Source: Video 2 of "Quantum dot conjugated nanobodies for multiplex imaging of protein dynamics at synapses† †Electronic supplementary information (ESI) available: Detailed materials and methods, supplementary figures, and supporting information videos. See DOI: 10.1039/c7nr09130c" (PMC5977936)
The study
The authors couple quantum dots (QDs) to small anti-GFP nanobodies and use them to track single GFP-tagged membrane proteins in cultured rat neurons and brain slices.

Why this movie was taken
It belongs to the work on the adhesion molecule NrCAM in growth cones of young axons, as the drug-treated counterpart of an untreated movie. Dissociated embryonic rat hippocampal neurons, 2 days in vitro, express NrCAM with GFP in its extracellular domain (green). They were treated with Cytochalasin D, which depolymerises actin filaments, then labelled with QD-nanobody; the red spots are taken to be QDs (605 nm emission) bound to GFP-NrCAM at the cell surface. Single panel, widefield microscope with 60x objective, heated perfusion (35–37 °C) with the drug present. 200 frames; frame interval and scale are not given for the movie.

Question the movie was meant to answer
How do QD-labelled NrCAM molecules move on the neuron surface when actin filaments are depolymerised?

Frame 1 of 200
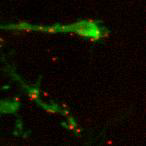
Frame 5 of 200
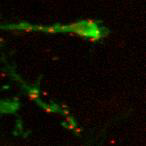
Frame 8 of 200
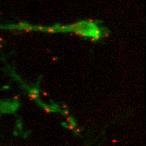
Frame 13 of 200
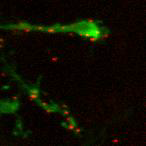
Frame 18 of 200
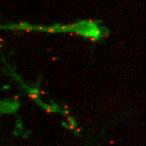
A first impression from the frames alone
Distal QDs shift together and in a graded way, as if the tip is slowly swinging under a still GFP picture. The notes treat the distal QDs as held and the tip QD as blinking with one small displacement. Across the contact sheets, the large QD near the tip, the tip QD and, less strongly, the next QD back all end displaced in about the same direction: outward and toward the growth cone's side. The large near-tip QD shifts gradually, more in the second half. The tip QD partly reverses around frames 182-188. The confined mid-shaft QD and the branch-point cluster stay put. The shift is largest at the tip and nearly absent at mid-shaft, which argues against stage drift and against independent diffusion. Inference: the membrane itself is bending, swinging or being pulled distally, and the held QDs act as fiducials. The still GFP layer would hide this. If so, part of the measured NrCAM 'mobility' here is process movement, and the actin-depleted process can still change shape, perhaps through microtubules or tension. Displacements were judged by eye and are a few pixels.

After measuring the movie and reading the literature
Apparent swinging nerve tip is partly picture drift
Glowing dots near the end of one drug-treated nerve process seem to shift together, but part of the shift is shared by dots across the picture, including one off the cell, and the remainder differs from dot to dot, so a swinging tip is not shown, although one dot does move more than the drift explains.

The test that would settle this cannot be run. The green membrane picture is one still image (0.03 pixel or less of movement), so process movement can only be inferred from the dots. The counts come from one process in one movie.

The movie shows neurons treated with Cytochalasin D, with quantum dots on NrCAM. The first reader thought the dots near a process tip shift together, more so towards the tip, as if it were swinging. The shift is visible: the large near-tip dot moves 1.0 pixel right and 1.7 up, its inner neighbour 1.1 and 0.7, the tip dot 1.1 and 0.8.

The rest of the field does not stay put. From frames 46-75 to the end, 11 of 11 other spots move up, by a median of 0.53 pixel, including one off the cell and both spots the reader took as fixed. Over the whole movie it is 7 of 11; two of the four exceptions jump a pixel or more down early on. Proximal-process registration also shows no net upward shift, so drift is shared but unevenly measured.

Some movement remains. The near-tip dot rises about 1 pixel (0.28 µm) more than the median and lies outside the range of the other spots. The three outermost dots share 0.6-0.8 pixel of sideways shift, with sideways correlations that compression did not reproduce. Raw upward shift increases along the process up to the near-tip dot. These points favour the reader.

Others do not. The next dot inward goes slightly the other way in the late window, the tip dot moves less than its neighbour, and it jumps out and returns while the neighbour keeps rising. Upward motion among the three outer dots correlates at only 0.10-0.39, whereas a planted swing gave 0.91-0.96 for the two pairs tested. Growth-cone dots have residuals as large. The near-tip dot also changes shape and brightness late, as a spot of several dots might; this cause is untested.

For four distal dots, drift correction changes fitted diffusion by under 10%, and slow movement alone falls below the paper's immobility cut-off, so inflated mobility is not supported here.

Fig. 2d appears to plot these five dots as stationary examples, and the supplement describes drift correction. Confined particles with slow drift are already described in another cell type. My verdict is drift plus independent movement, about 65% likely; movement of the process itself keeps about 25%.

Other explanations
1. Slow graded swing of the distal process (the reader's reading). For: x correlations 0.54-0.80, constant x spacing of P3, T1, T2, rising raw y shift P1 to T1, affine residuals of one sign in 5 of 5 over the whole movie. Against: y motion of the pairs among P3, T1, T2 is weak (0.10-0.39) where a planted swing gave 0.91-0.96 for two of these pairs; T2 moves less than T1 in y and opposite to it late; P2 moves the wrong way in the late window; in the 46-75 to 146-175 window P3 and T1 have affine x residuals of 0.01 and 0.06. About 0.12.
2. Sideways shift of the segment beyond P2 as one piece, not graded. For: 3 of 3 QDs beyond P2 end 0.6-0.8 px right of the off-cell QD. Against: cone QDs have x shifts of similar size and either sign; about 0.2 µm in compressed video. About 0.13.
3. T1 holds more than one QD and its centre moves as emitters change. For: T1's red image becomes taller and dimmer in frames 141-200 (sy 1.1 to 1.5, amplitude about 245 to about 205). Against: in luma it moves too (125.7 to 124.5) and brightens. About 0.3 for T1's extra rise; compatible with the best explanation.
4. Compression artefact alone. Against: luma fits and phase correlation show T1 moving the same way. About 0.05.

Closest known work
PMC5977936 (passages opened): same QDs plotted as stationary tracks; drift correction described; no process movement claimed in the passages read.
PMC2518865 (passages opened; nearest in kind): particles on HeLa surfaces include 'confinement with a slow drift', and Cytochalasin D leaves directed particles stationary or diffusive. Same kind of track; different cell and cargo, no process swing.
PMC6297241 (passages opened): EphB2 QDs in hippocampal neurons show directed surface motion unaffected by actin or microtubule drugs. Differs: brief runs of single receptors, not a shared slow shift.
PMC8655078 (passages opened): sample drift as a general cause of distorted tracks, from temperature and mechanical relaxation.
PMC3846871 (abstract opening only): cytoskeletal parts and axon stiffness.
Left as new: nothing established; only an unexplained extra movement of one QD.

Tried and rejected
GFP as a movement check (static). My first drift estimate used 6 of 11 spots, chosen as steady; all 11 were then used. Branch cluster and mid-shaft QD as early fixed points (jumping or changing composition), though from frame 46 both drift up with the rest. Affine drift: window-dependent and poorly constrained at the distal end. Luma-only fits: pulled by static green. Brightness gating and high-pass: P3-T1 x stays 0.60, above the 0.36 null, against my reading; T1-T2 falls to 0.34. Mobility: first-five-lag D for P2, P3, T1, T2 is 0.0091, 0.0104, 0.0043, 0.0207 before and 0.0091, 0.0095, 0.0042, 0.0199 µm²/s after drift correction; the slow component alone gives 0.0003-0.0033, below the 0.005 cut-off. This applies to these 4 QDs only.

